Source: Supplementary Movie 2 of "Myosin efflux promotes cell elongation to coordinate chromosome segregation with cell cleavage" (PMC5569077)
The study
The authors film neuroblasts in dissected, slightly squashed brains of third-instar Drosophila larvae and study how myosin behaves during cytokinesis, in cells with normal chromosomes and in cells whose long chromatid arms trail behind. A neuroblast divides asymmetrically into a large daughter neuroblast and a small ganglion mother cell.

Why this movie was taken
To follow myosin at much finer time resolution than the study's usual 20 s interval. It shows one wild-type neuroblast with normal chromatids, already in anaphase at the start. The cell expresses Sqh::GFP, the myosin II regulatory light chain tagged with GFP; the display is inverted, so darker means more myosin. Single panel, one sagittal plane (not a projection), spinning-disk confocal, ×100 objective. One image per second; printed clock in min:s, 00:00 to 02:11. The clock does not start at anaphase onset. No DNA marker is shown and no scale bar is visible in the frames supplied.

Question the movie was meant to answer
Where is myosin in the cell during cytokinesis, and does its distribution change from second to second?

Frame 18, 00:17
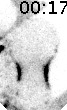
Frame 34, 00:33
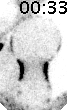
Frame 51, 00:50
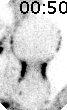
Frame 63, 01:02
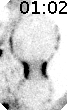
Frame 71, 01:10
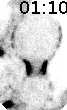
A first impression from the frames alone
Cortical myosin spreads poleward from the ring's edge and detaches as arcs while the ring is still constricting. Frames: Sqh::GFP first leads from the exposed ring edge onto the shoulder (about 00:11), then lies farther along the flank, and by 00:29-00:33 forms arcs on both flanks separated from the ring by paler cortex. The exposed leading edge passes the lobe's widest part by about 00:50. Established: textbook descriptions place active myosin at the equator and mostly cleared from the rest of the cortex at this stage. Inference: the order and its occurrence on both flanks favour myosin leaving a working ring and moving with cortical actin. A travelling wave of recruitment and release would look alike in one plane. An outward stream during constriction would run against the usual idea of flow towards the equator.

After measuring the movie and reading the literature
Myosin spreads from division ring towards cell pole
While a fly neural stem cell is still pinching in two, myosin appears beside the pinching ring and then progressively nearer the pole of the larger half, which is the main finding this paper already reports for this very cell.

The main limits first. Only one cell was filmed at one second, and an ordered front could be measured on 1 of its 2 flanks. Where the molecules come from cannot be tested in this movie.

While the ring of this neuroblast is closing, myosin appears next to the ring, then on the lateral cortex, and later nearer the pole. On the right flank, which faces empty background, onset climbs from row 50 in frame 9 to row 26 in frame 67, at 0.4 to 0.5 pixels per second along the arc whichever threshold is used. The ring opening shrinks from 24 to 10 pixels by frame 61, so this happens during constriction. The zone beside the ring brightens and then fades as the arc grows, which is the reported detachment, though some signal stays. The left arc is real, but spots precede it, much of it fills almost together, and a bright neighbour adjoins it, so it does not support movement from the ring independently.

The cause is partly settled. Most linked streaks drift poleward, at 0.06 to 0.14 pixels per second while the front advances, several times slower than the front. The same linker recovers fast synthetic streaks, so it was not blind to them. Some streaks did not move poleward, and one in each coordinate moved towards the ring. This disfavours simple transport and suggests myosin also joins the cortex ahead of the drifting patches, but diffusion or unresolved fast patches could do the same.

The event itself is the paper's headline. The movie's supplementary title names the outward flux, and Figure 3 uses this cell with arrowheads, a kymograph and regional intensities, then surface patches and photoconversion. Supplementary Figure 5 shows ring-converted myosin on the cortex; its cytoplasmic control shows no converted signal even early, so I regard it as a weak exclusion. The authors do not exclude a cytoplasmic contribution, and reviewer 3 disputed the word efflux because of the gap and the all-round label. Supplementary Figure 3 shows the enrichment in other fly cells.

In the other movies, 2 of 2 wild-type cells and the Pbl-NLSmut cell show cortical myosin, and the one pebble mutant lacks comparable arcs, in line with Figure 4. Later work from the group repeats the finding and links it to one Pebble isoform. Flow towards the furrow is known earlier in anaphase, so a later outward phase need not contradict it (inference).

What is left is the speed mismatch: one flank, one cell, a lead only.

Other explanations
1. Transport of ring myosin alone, 0.08: for, patches and photoconversion; against, front about three to seven times faster than streaks in the same period and the left arc filling nearly at once. 2. In-place wave of recruitment and release with little transport, 0.14: for, speed mismatch, paler gap, left spots before the arc, and later work in which Pbl-B enlarges the Rho1 zone; the cytoplasmic photoconversion control excludes it weakly, because in Supplementary Fig. 5a the 561 nm panel looks empty even at 0:20, so dilute converted myosin could be missed (inference). Against, poleward streaks and ring-converted label on the cortex. 3. Drift, focus, rotation or neighbour signal, 0.03: for, single plane and bright left neighbour; against, stable interior, exposed right flank, ordered front, repeat in other cells.

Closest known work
Nearest: PMC5569077 (source, opened), same cell, same event, same interpretation plus photoconversion and pbl mutants; left over: only the front-versus-streak speed mismatch. PMC10238489 (opened at passages): same group, outward flow shortly after furrow onset, Pbl-B enlarges the Rho1 zone and drives it; no speed comparison in the passages read. PMC5680339 (opened at passages): earlier anaphase flows in neuroblasts run towards the furrow at 96-207 nm/s; opposite direction and earlier stage.

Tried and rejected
Fixed-centre polar kymographs kept only as a picture: the clock contaminates the top and the lobe moves. First ring-width measure found one wall only; replaced by an opening measure, unreliable from frame 66. Block cross-correlation of streaks gave inconsistent shifts, many of 0-1 px per 10 s, and stopped with an index error; not used. Seeded ridge tracks gave 0.03-0.30 px/s with modest fits, and two moved ringward; replaced by automatic linking, in which frames 9-75 gave poleward streaks in 3 of 4 (row) and 2 of 4 (arc), one arc streak going ringward at 0.15 px/s, and frames 61-131 gave 4 of 6 and 6 of 6, one row streak going ringward. Row half-maximum front failed (r2 0.33). No physical speeds: pixel size not calibrated.

